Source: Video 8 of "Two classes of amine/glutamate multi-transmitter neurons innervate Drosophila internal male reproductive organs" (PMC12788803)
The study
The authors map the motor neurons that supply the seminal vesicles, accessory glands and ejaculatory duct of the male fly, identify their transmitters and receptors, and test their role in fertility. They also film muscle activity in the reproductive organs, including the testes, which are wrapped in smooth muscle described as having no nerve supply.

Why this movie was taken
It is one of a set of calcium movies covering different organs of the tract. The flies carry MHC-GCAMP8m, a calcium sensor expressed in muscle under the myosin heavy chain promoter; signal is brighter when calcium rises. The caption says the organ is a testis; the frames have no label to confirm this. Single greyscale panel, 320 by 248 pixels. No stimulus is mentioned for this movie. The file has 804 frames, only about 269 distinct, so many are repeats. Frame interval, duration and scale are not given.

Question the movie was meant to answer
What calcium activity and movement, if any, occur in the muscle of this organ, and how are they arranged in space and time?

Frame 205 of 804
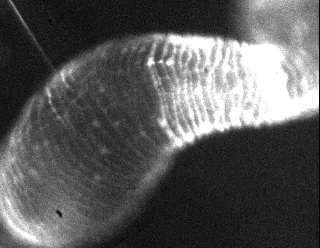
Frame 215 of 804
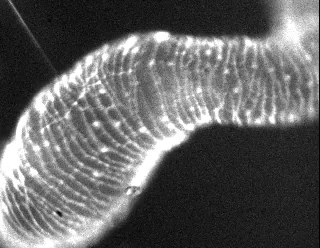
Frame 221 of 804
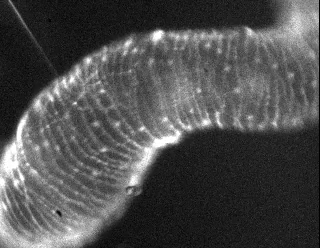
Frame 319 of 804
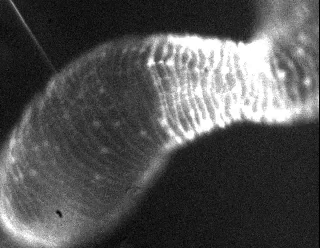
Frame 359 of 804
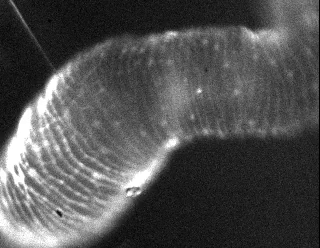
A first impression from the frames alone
Crossing of the border may depend on how long the rounded end has rested, not only on wave direction. Seen: the rounded end fired about 8 frames after the first segment in the squeezes starting near 199 and 587. In both cases it had not fired as a group for roughly 200 frames (since at least frame 1, and since its solo squeeze at 359-381). It did not follow promptly when it had rested less: about 90 frames before the 313 squeeze (it fired alone some 45 frames later), about 45 before 425, and about 50 before 773. Rest time therefore separates success from failure as cleanly as the far-end start favoured in the notes; the two are confounded. Inference: the border may be a weak junction that works only when the downstream muscle has recovered excitability or refilled its calcium stores, giving conduction block at short intervals as in partly coupled heart tissue. The first squeeze cannot be scored because its history is unknown.

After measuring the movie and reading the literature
Testis end lights away from shared border
In one film of a fly testis, the rounded end squeezed together with its neighbouring segment twice out of six times, both after long rests, but its calcium signal was seen starting away from their shared border, so the film gives no support for a weak junction that needs time to recover.

What could not be tested comes first. Nobody paced or inflated this organ, its underside is out of view, and it is one recording with six squeezes. No mechanism is shown.

The muscle sheath works in two parts, a straight first segment and a rounded end, with a border at the bend. The first reader saw the rounded end join the first segment only after long rests and proposed a weak junction that needs recovery.

The timing is right. The first segment squeezed six times and the rounded end four, two of them paired. Pairings came after at least 199 and 232 frames of rest; the three failures with known history came after 108, 70 and 70. Rest sorts 5 of 5, with a one in ten chance; start site sorts 6 of 6, one in fifteen. The two are confounded, as the reader said.

'Crossing' is not what the visible face shows. In 2 of 2 pairings the rounded end first lights away from the border. At frame 205 outer-curve fibres light while the strip beside the border is 9% dimmer. At 593 the middle is 11-24% brighter, the border strip 12-14% dimmer, and the first segment's front has not arrived. Newly bright pixels lie a median 93 and 112 pixels from the border. That automatic map is weak, since movement also gives hits in failed squeezes. Solo start sites vary: one at the outer edge, one nearer the border.

Recovery is not a clear limit. The rounded end fired by itself after 110 frames, yet ignored a front arriving about 114 frames after an earlier firing. This covers one failure of three; the two at 70 frames could still be refractory.

I favour two separately firing zones that twice nearly coincided, at about 50%. Chance gives this 2-7% of the time for 8-10 frame windows and up to 25% for 30, so coupling remains possible. A mechanical version has some support: isolated fibres lit without spreading in one failed squeeze. But all four failures stretched the end as much or more.

Video 7, captioned as accessory gland, is the same recording in a wider field, so there is no replicate. Another organ there, probably the accessory gland, passed 14 of 14 waves, even 24 frames apart.

The paper calls the activity weak, seemingly random and uncoordinated; the passages read give no border or start-site analysis. Mouse tubules show related spontaneous calcium waves. Left as new is the layout in one organ. Pacing, inflation and imaging from both faces would decide.

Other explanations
1. Stretch coupling (about 22%): the squeeze distends the rounded end and sets off a site inside it. For: it widens before ignition in 2 of 2 pairings (147.5 to 156 px by 205; 148 to 154.5 px by 593), and in 1 of 4 failures (313) isolated edge fibres light at 325-333 without spreading. Against: 4 of 4 failures widen as much or more overall (146 to 158.5; 147 to 158.5; 142.5 to 153.5; 138.5 to 151.5). Stretch alone is not enough.
2. Recovery-limited conduction through a weak junction, the first reader's idea (about 15%). For: rest separates 5 of 5 scorable squeezes; a few bright pixels near the border; an underside path is unseen, and the diffuse light at 593 probably comes from out-of-focus fibres. Against: visible ignition is remote in 2 of 2; self-firing at 110 frames.
3. Start site or direction controls spread (about 7%). For: 6 of 6 separated. Against: the same remote ignition.
4. Common trigger outside the frame (about 5%). No direct evidence either way.
5. Display or splice artefact (about 1%). Video 7 shows the same events, but being the same recording it excludes only editing of the crop.

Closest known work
Nearest: PMC12788803, opened. Same movie, called random and uncoordinated. Left as new: the two-zone layout with a border, and where each rounded-end firing starts, in one organ.
PMC7840184, opened: mouse seminiferous tubules contract spontaneously with longitudinal Ca2+ waves in vivo; local ATP responses in isolated tubules do not propagate. Same: contractile testis wall. Differs: species, and no fixed border or rest dependence in the passages read.
PMC10146185, opened: Rhodnius seminal vesicle, transparent accessory gland and duct contract spontaneously; testes little or none.
PMC4725342, opened, only a reference-list passage returned; abstract covers multinuclear smooth-like fly testis muscle.
PMC12632312 (pressure raises lymphatic firing) and PMC8517141 (gap-junction model): abstracts only; leads for the stretch and coupling rivals.

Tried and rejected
Stretch size as sole trigger: does not separate successes from failures. Video 7 as a replicate: same recording. More events in its extra frames: none in the rounded end. Automatic map of newly bright pixels: movement produces hits in 5 of the 7 failed-squeeze control frames plus 2005 in the frame-1 squeeze with a later baseline, 0 in only one, so it is not decisive. History of the first squeeze: no strong decaying tail in the rounded end (68-73 at frames 1-29 against 66 later), but its rest cannot be fixed. Not possible here: pacing, underside view, real time scale.

